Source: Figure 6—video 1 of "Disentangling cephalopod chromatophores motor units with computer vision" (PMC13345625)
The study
The authors use computer vision on videos of cephalopod skin to work out how motor neurons are mapped onto chromatophores, the pigment organs that radial muscles pull open and that recoil elastically. Most of the work infers this from spontaneous activity; here they control one motor neuron directly.

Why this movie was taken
It is a direct test using a reduced preparation of a juvenile bobtail squid, Euprymna berryi: brain and pinned mantle joined only by the pallial nerves. One motor neuron in the posterior chromatophore lobe is held in whole-cell patch clamp (current clamp) and receives a 1-s-long current injection. Left: mantle skin, camera at 30 fps; the dark spots are chromatophores, with no fluorescent label; black side bars are empty. Right: membrane potential of the patched neuron (mV) against time (s), drawn progressively in synchrony with the video; the axis runs from about 4.1 to just after 6 s. No scale bar.

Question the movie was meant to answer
Does driving a single motor neuron change the chromatophores in view and, if so, which ones, when, and with what shape or direction?

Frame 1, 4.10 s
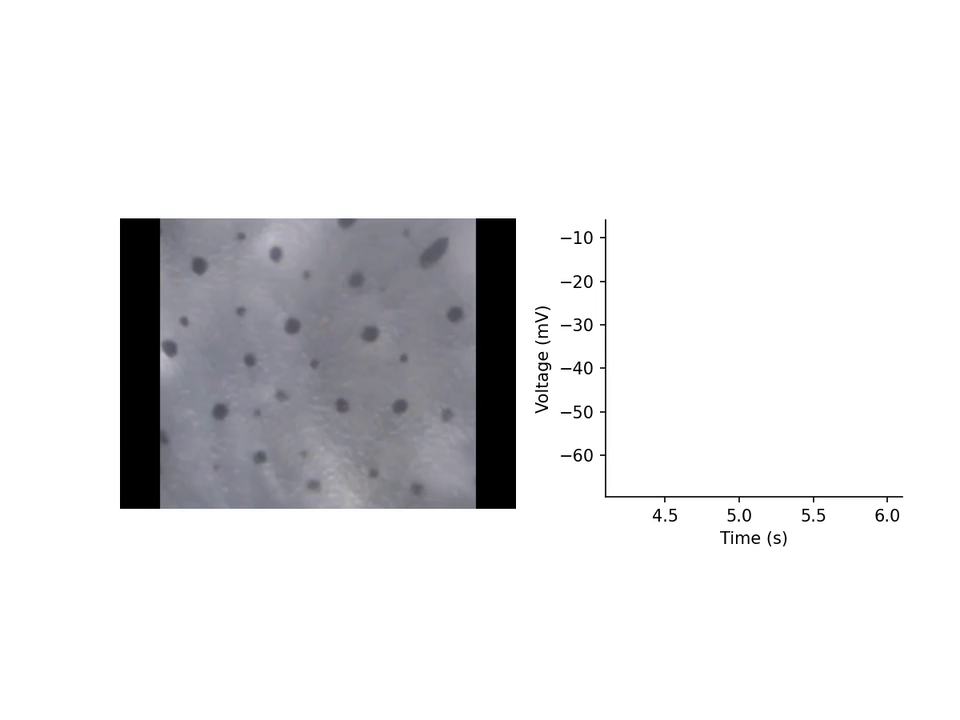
Each dark spot is a chromatophore: a pigment cell with an elastic sac, ringed by radial muscles. Motor neurons in the brain's posterior chromatophore lobe send axons through the pallial nerve to these muscles. In other cephalopods these endings release glutamate, the muscles shorten and pull the sac out into a wider disc, and when firing stops the sac recoils elastically. One neuron can supply muscles on several chromatophores, and one chromatophore can be served by several neurons, so a single neuron may pull only one sector of a sac. Here, driving one patched neuron will test which chromatophores belong to its motor unit and in which direction each is pulled.

For now the skin is mostly relaxed: nearly all the chromatophores are compact and roughly round, as expected when elastic recoil dominates. Their differing sizes probably reflect age, depth or residual muscle tone. One is the exception, already drawn out into a long ellipse, which suggests uneven tension along one axis, perhaps from tonic activity in other motor neurons, local muscle contraction or stretch of the pinned skin. Because this shape is present at the start, it cannot yet be credited to the patched cell. No voltage has been drawn, so that neuron's resting potential and firing are still unknown.

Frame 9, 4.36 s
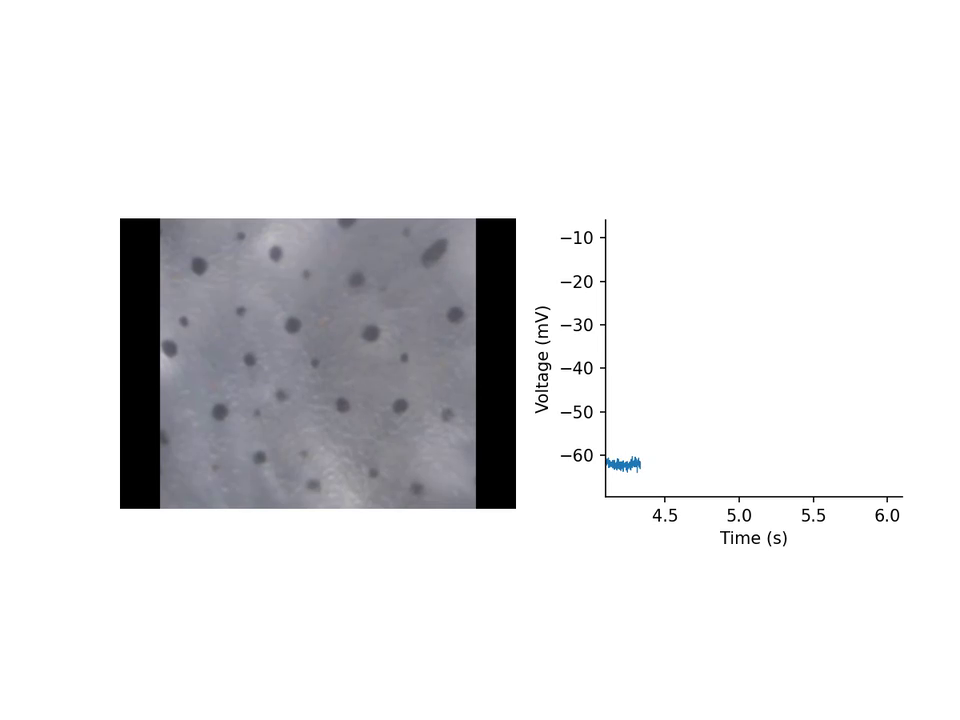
The patched motor neuron is at rest and silent. Its membrane potential holds near −62 mV, with fluctuations of only a millivolt or two and no spikes or sustained depolarisation, so the current step has not yet begun. Those small fluctuations could be recording noise, channel noise or weak synaptic input; the trace cannot separate them.

With no spikes travelling down this cell's axon, its muscles should receive no drive from it, and the round chromatophores keep essentially the same sizes and shapes. This gives a quiet baseline against which any later expansion can be judged.

The elongated chromatophore is not static: it stays stretched but shortens by about a tenth during the neuron's silence. Ongoing firing of the patched cell is therefore an unlikely cause of its shape, and its tension is easing a little for some other reason, probably less drive from other motor neurons or slow muscle relaxation. Its behaviour does not rule out the patched neuron also supplying some of its muscles.

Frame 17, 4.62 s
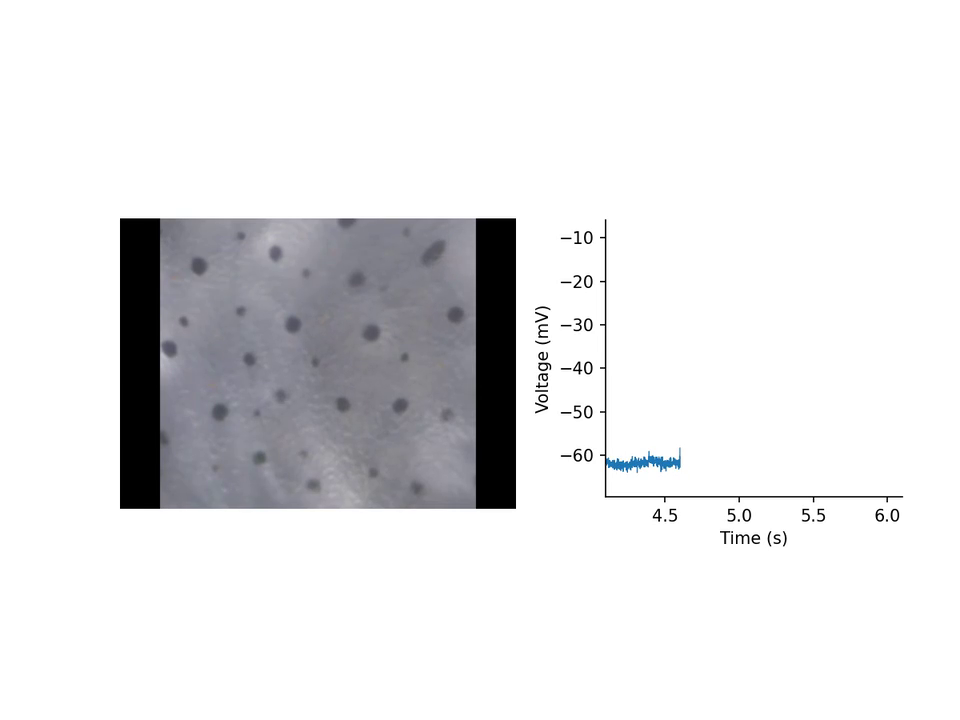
The patched motor neuron stays silent for almost the whole interval, then its membrane potential jumps from about −62 to −58 mV at the very end of the trace, near 4.60 s. This is probably the start of the current step. Injected current begins charging the membrane toward spike threshold, although part of an instantaneous jump can be the voltage drop across the pipette's series resistance. No action potential has been drawn. Before the jump, the potential wandered by only about a millivolt, with one tiny upward blip near 4.4 s, too small to tell weak synaptic input from noise.

The compact chromatophores show no expansion. That is expected: the cell must first spike, the spike must travel down the pallial nerve, and transmitter must make the radial muscles shorten. Their steady size still serves as the unstimulated baseline.

The elongated chromatophore is active on its own account. It enlarges by nearly a fifth around 4.45 s and then shrinks by about as much, to its shortest yet, while the patched neuron shows no spikes. In another squid, expanded chromatophores make small repeated expansions driven by brain motor neurons (PMC3069962), so other neurons are probably pulling on it here.

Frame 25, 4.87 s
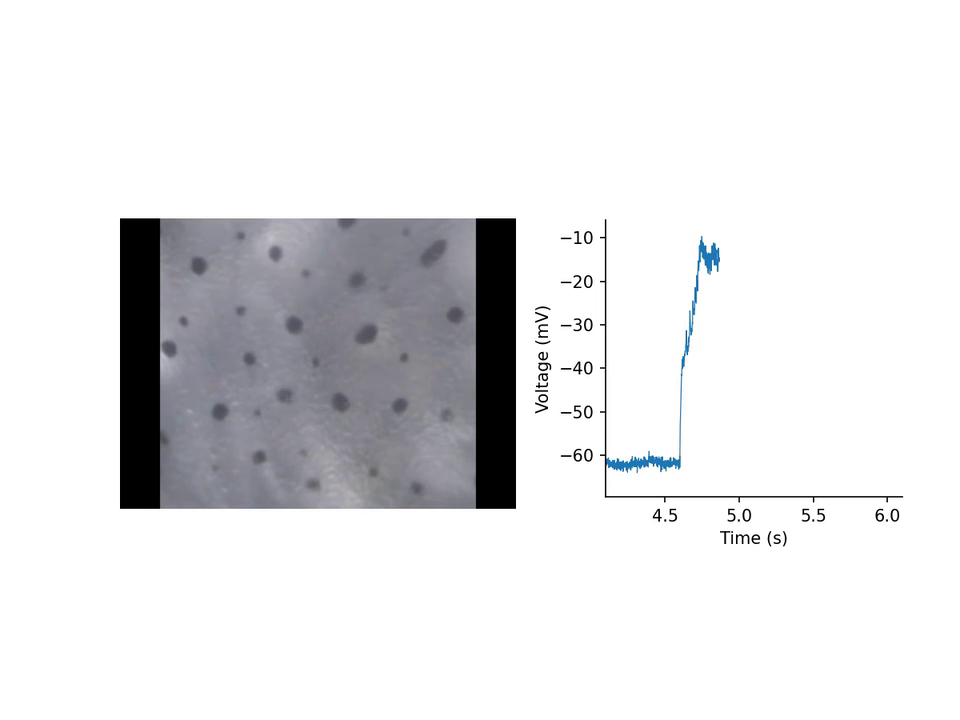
The patched motor neuron is now strongly depolarised, and its first muscles respond. Its potential jumps from −62 to about −40 mV, climbs to about −10 mV by 4.75 s and settles near −14 mV. Blips of a few millivolts ride on the climb from about 4.65 s, some 20 to 25 ms apart. They may be axonal spikes shrunken by the time they reach the soma, since many molluscan somata spike poorly, while the ramp could reflect voltage-gated inward current or closing potassium channels. Uncorrected series resistance may exaggerate the values.

The compact sacs stay at baseline through 4.80 s. At 4.84 s, about 0.24 s after the step began, three central ones make their first small move, and by 4.87 s the expansion is plain: one is an oval nearly half as large again, a neighbour has grown as much, and a small pale one has almost doubled. A fourth has barely begun. Each is drawn toward the skin between them, suggesting that the neuron drives mainly the radial muscles on their facing sides. If the blips are spikes, firing began about 0.2 s before any movement, so the delay probably covers nerve conduction, transmission and build-up of muscle force.

Most other chromatophores do not change. The pre-stretched one lengthens again at about 4.80 s, just before the group moves; since it also fluctuated before the step, this need not be a response to the patched cell.

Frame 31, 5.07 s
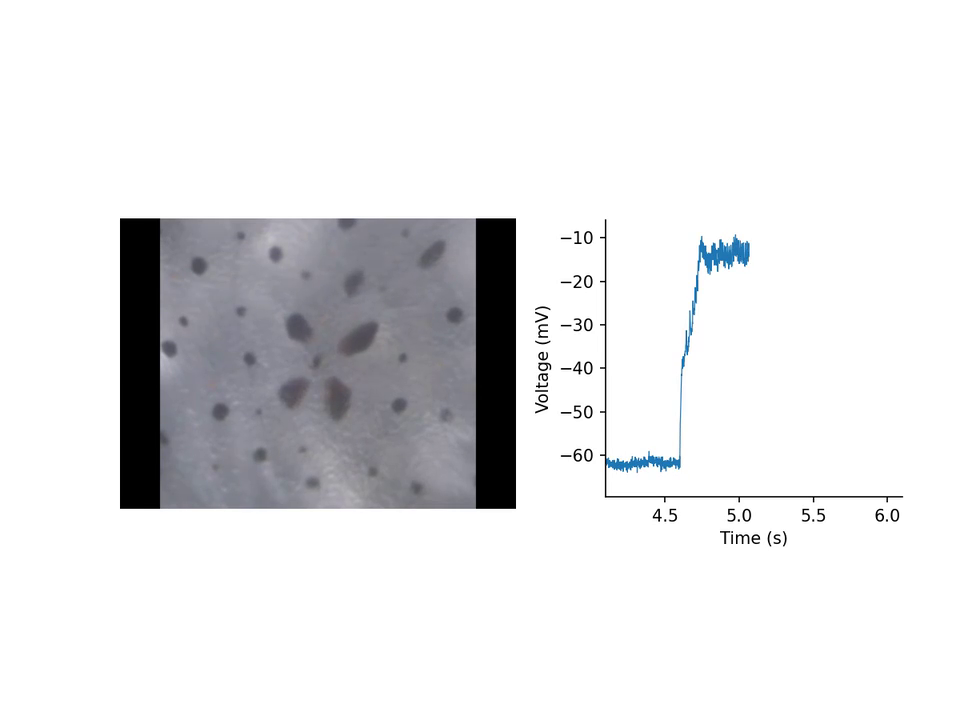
The neuron's motor unit is now recruited more fully, and its pull is clearly directional. Over 0.2 s, four central chromatophores enlarge progressively, the upper-left one lagging the other three. They become ovals or wedges stretched mainly toward the skin between them, their far edges moving little, and pigment thins at some edges as the sacs are drawn out. This strengthens the idea that the neuron drives mainly the radial muscles on their facing sides; activating every muscle around a sac should give a rounder disc.

The tiny chromatophore between them and one farther above also elongate, each roughly doubling in area, though less than the main four. They may receive fewer or weaker inputs. Several other neighbours keep their size and shape but slide toward the group by up to about a sixth of a sac's width, so the contraction also drags the skin. That tug moves sacs without stretching them, which makes direct input the likelier cause of elongation in the tiny and upper ones, without proving it.

The soma stays near −13 mV with fluctuations of a few millivolts, possibly shrunken axonal spikes. Expansion continuing through this steady depolarisation suggests that repeated spikes are summing muscle force against the sacs' elastic recoil.

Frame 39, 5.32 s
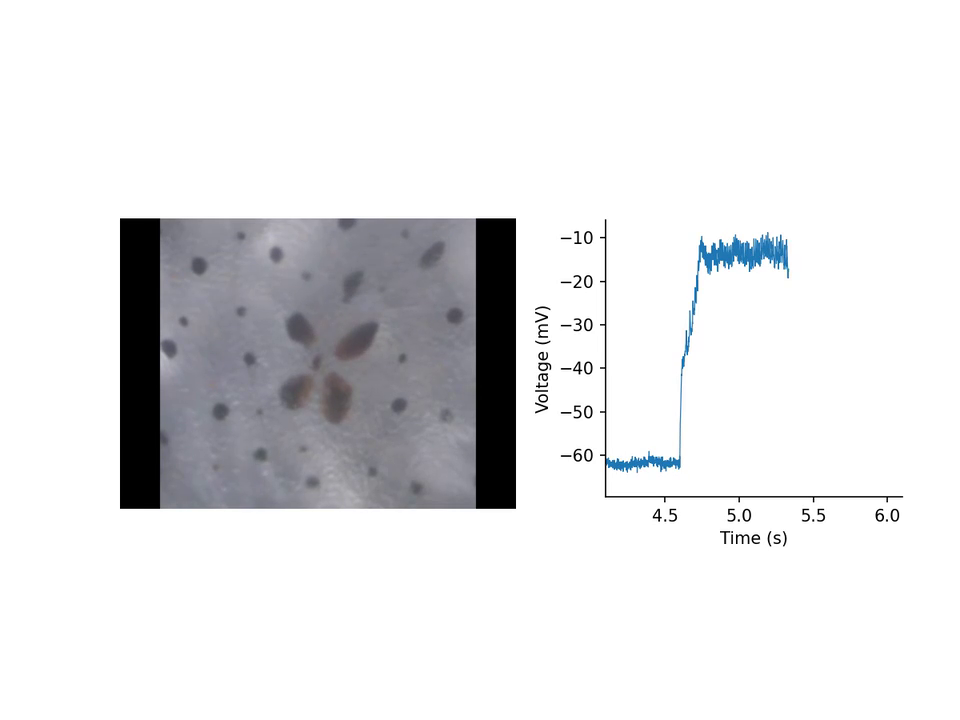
The motor unit keeps pulling under sustained drive, but its expansion is slowing, as expected when muscle force approaches balance with the stretched sacs' elastic recoil. The same four central chromatophores enlarge only modestly over this quarter second, much less than in the preceding one. Their pigment thins most toward the skin they share, clearest in the upper pair and the lower-left one, whose far sides stay dark. This lopsided thinning is stronger evidence than outline alone that muscles on the facing sides do most of the pulling. The lower-right sac thins more widely, so more of its muscles may be engaged.

The tiny central chromatophore and the one farther above stay elongated, the latter tapering toward the group; input and passive tugging both remain possible. No new chromatophores clearly join.

The soma holds near −13 mV, its fluctuations slightly larger, perhaps reflecting continued attenuated spiking. The brief dip to about −19 mV at the end is not repolarisation.

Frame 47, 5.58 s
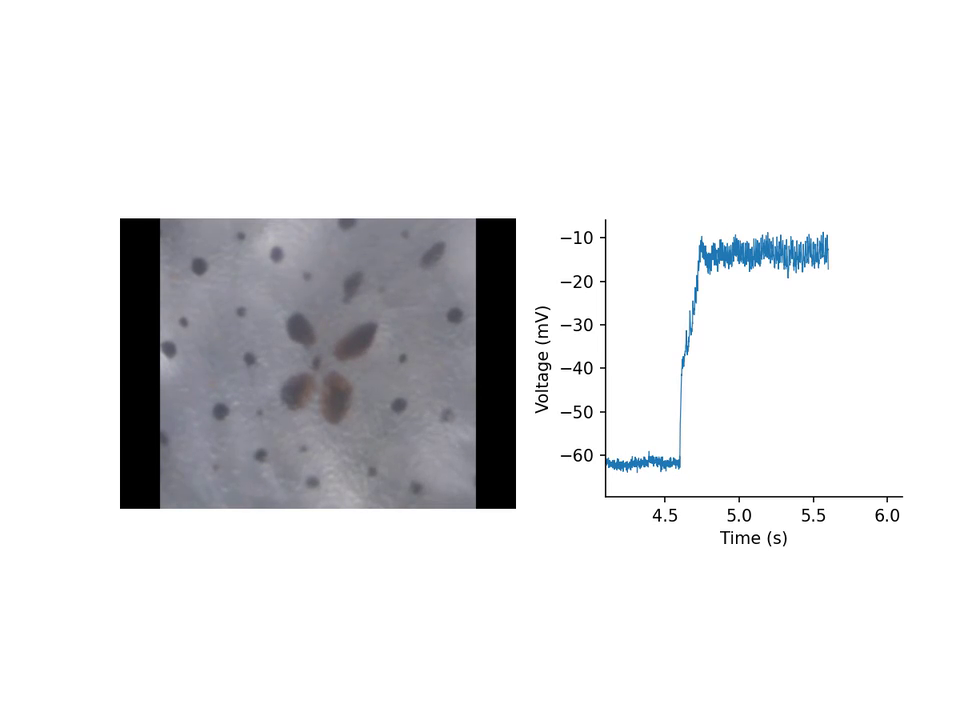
The motor unit has reached a plateau: the neuron still drives its muscles, and their pull now nearly balances the elastic recoil of the sacs. The four central chromatophores hold almost the same size and shape for the whole quarter second, with pigment still thinnest toward the skin they share, most plainly in the lower-left sac. They neither pulse nor sag visibly, so the contractions are probably fused into a steady pull, without obvious fatigue or transmitter depression.

The soma stays near −13 mV, but its fluctuations, about −9 to −18 mV, are now larger and look more separated than early in the plateau. If they are attenuated spikes, firing may be slowing while remaining fast enough to sustain tension; the trace alone cannot prove this.

After nearly 1 s of drive, no further chromatophores have clearly joined, so the responding set in view looks fixed, not gradually spreading. The current should end about now, but neither repolarisation nor recoil has appeared.

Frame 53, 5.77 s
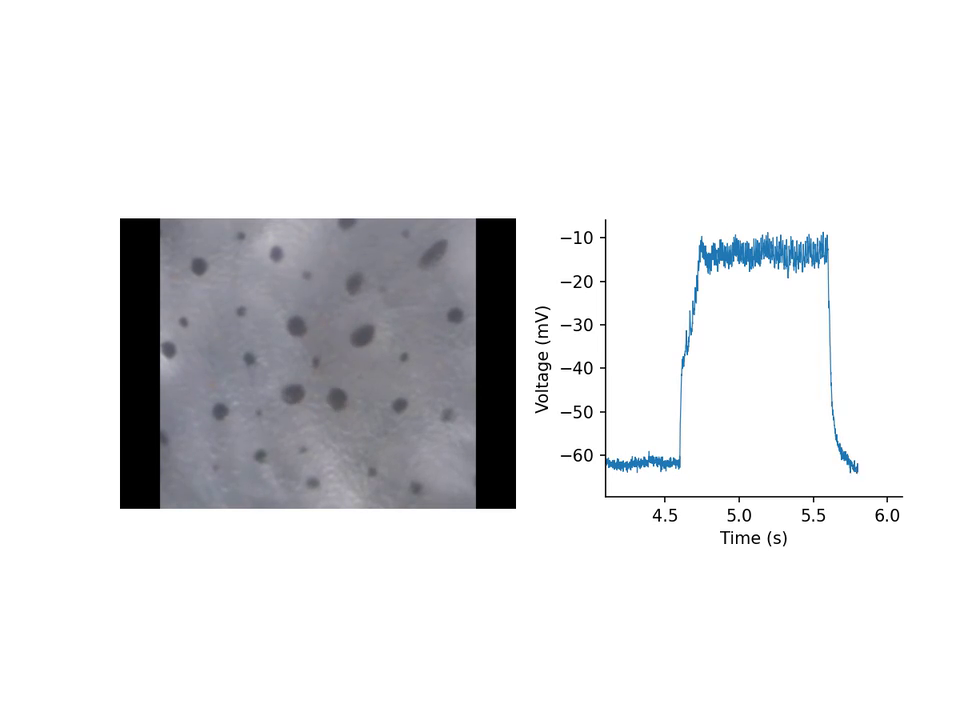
The neuron's drive has stopped, and its motor unit relaxes by elastic recoil. The soma falls from about −14 to −50 mV within some 35 ms of the current ending near 5.60 s, then drifts to about −63 mV. The large fluctuations vanish, as expected if they were attenuated spikes, though voltage-dependent channel noise would stop too.

The four central chromatophores stay open for almost another 0.1 s, then shrink together, giving up most of their expansion in the next 0.1 s, between about 5.70 and 5.80 s on the voltage axis. The lag probably covers the last spikes' conduction, transmitter clearance and muscle relaxation. It is shorter than the 0.24 s onset delay; much of that longer delay was probably the time repeated spikes needed to build force.

The sacs withdraw from the skin between them and lose their thinned inner margins as pigment gathers again, which supports a one-sided pull. They are not yet back to rest: three are still about 1.6 to 2.2 times their resting area and the lower-left one about four times, with the upper-right one oval. The chromatophore above also shortens.

The pre-stretched chromatophore does the opposite, lengthening suddenly while the patched neuron is already back near −62 mV. Something else drives it, probably other motor neurons.

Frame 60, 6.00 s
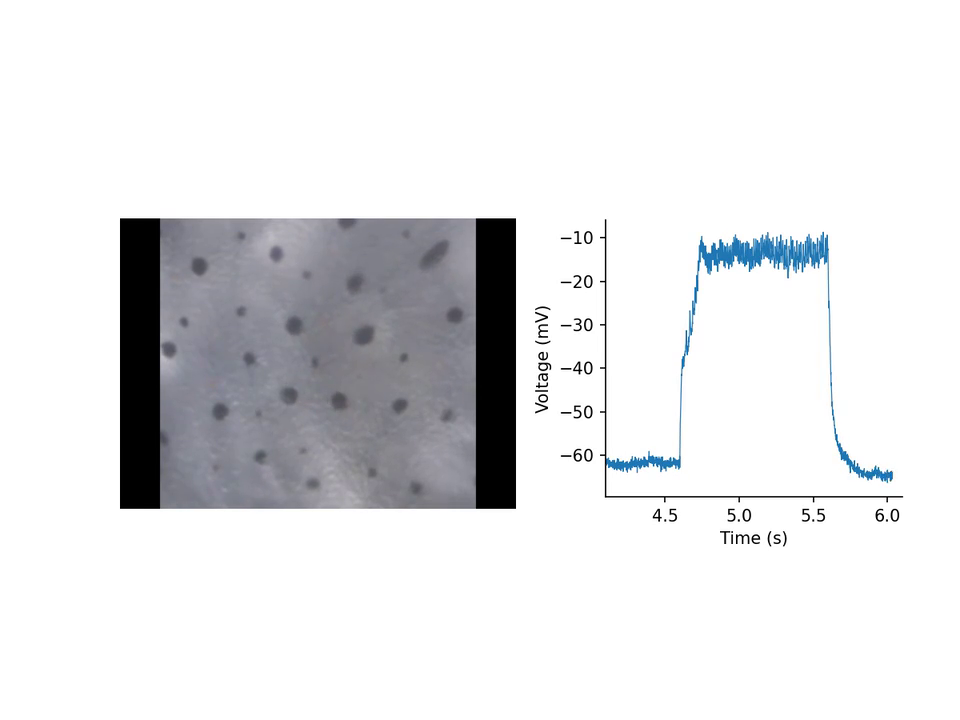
The motor unit is still relaxing, slowly, and its neuron settles slightly below its starting potential. After the fast collapse, the four central chromatophores shrink in a small, slow tail. They become rounder as their centres shift outward, away from the skin they shared, the reverse of the one-sided pull. Recoil is incomplete: three sacs remain about 1.3 to 1.5 times their resting area, the upper-right one still oval, and the lower-left one is about 2.7 times, and all four still sit slightly inward of where they began. The tiny central chromatophore and the one farther above have shrunk but remain longer than at rest. With no spike-like fluctuations left at the soma, this tail probably reflects the last muscle relaxation and viscoelastic recoil.

The soma levels off near −65 mV, 2–3 mV below its earlier −62 mV. This may be an afterhyperpolarisation from lingering potassium conductance or sodium-pump activity, though recording drift is possible.

Most other chromatophores keep their size. The pre-stretched one stays long, longer than when the current step began. In this trial, driving one neuron thus opened a small local group largely reversibly, with a directional pull and no visible rebound or spread.

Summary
Chromatophore motor neurons in the brain drive radial muscles that stretch elastic pigment sacs, and the sacs recoil when drive stops. The patched neuron first rested silently near −62 mV while nearly all the sacs stayed compact. From 4.60 s it depolarised, reaching about −10 mV by 4.75 s and then holding near −13 mV. Its small fluctuations may be attenuated axonal spikes.

Central sacs first moved at 4.84 s and were plainly opening by 4.87 s. By 5.07 s four were clearly stretched toward the skin between them, and by 5.58 s they held a plateau at about 3.5 to 9 times their resting area, probably a fused contraction balanced by recoil. After the neuron began repolarising near 5.60 s, the sacs stayed open for almost 0.1 s, then collapsed mainly between 5.70 and 5.80 s on the voltage axis.

At 6.00 s the neuron was near −65 mV and the group was mostly relaxed. Recoil was incomplete: three sacs were still 1.3 to 1.5 times their resting area, and the lower-left one about 2.7 times, darker than at rest and displaced inward.

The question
Yes: driving one neuron opened a local group of four chromatophores. A tiny one between them and one farther above about doubled in area, a smaller response, while most neighbours did not expand. Movement appeared about 0.24 s after depolarisation began and largely reversed after it ended. Each main sac became an oval or wedge, its centre moving toward the shared skin, so the pull was directional; the lower-right sac also broadened on its other sides.

The movie answers clearly which chromatophores in view responded, when and how (4.62, 4.87, 5.07, 5.58, 5.77 and 6.00 s). It answers only partly whether every response was direct: the muscles are unseen, recruited neurons remain possible, and this is one trial. Several neighbours slid toward the group without stretching, so passive tugging alone is a weaker explanation for the two smaller responses.

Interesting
1. The four sacs converge on one skin patch. The axon may branch there and supply whichever muscles lie within reach, making the unit a patch of skin rather than a set of whole chromatophores. The convergence is clear; the wiring is a guess. Dye-filling the neuron and staining muscles and terminals would test it.

2. The lower-left sac, small and pale at rest, opened as far as some of its partners and recovered least, about 79% against 86 to 92%. It may have denser input, a softer sac or slower-relaxing muscle. I am fairly sure of the difference but not its cause. Longer recordings with graded, repeated steps, then glutamate-receptor block, would help separate nerve drive from mechanics.

3. The pre-stretched chromatophore fluctuates by itself. Its area varies several times more than that of most round, non-responding neighbours: it re-expands near 4.45 s while the patched neuron is silent, again near 4.80 s, and again near 5.77 s after that neuron has repolarised, with gradual shrinkage between. Small repeated expansions in another squid need an intact nerve from the brain (PMC3069962), so other motor neurons are the likely cause, though local muscle activity could do it. Tracking it before and after cutting the pallial nerve would test for brain drive.

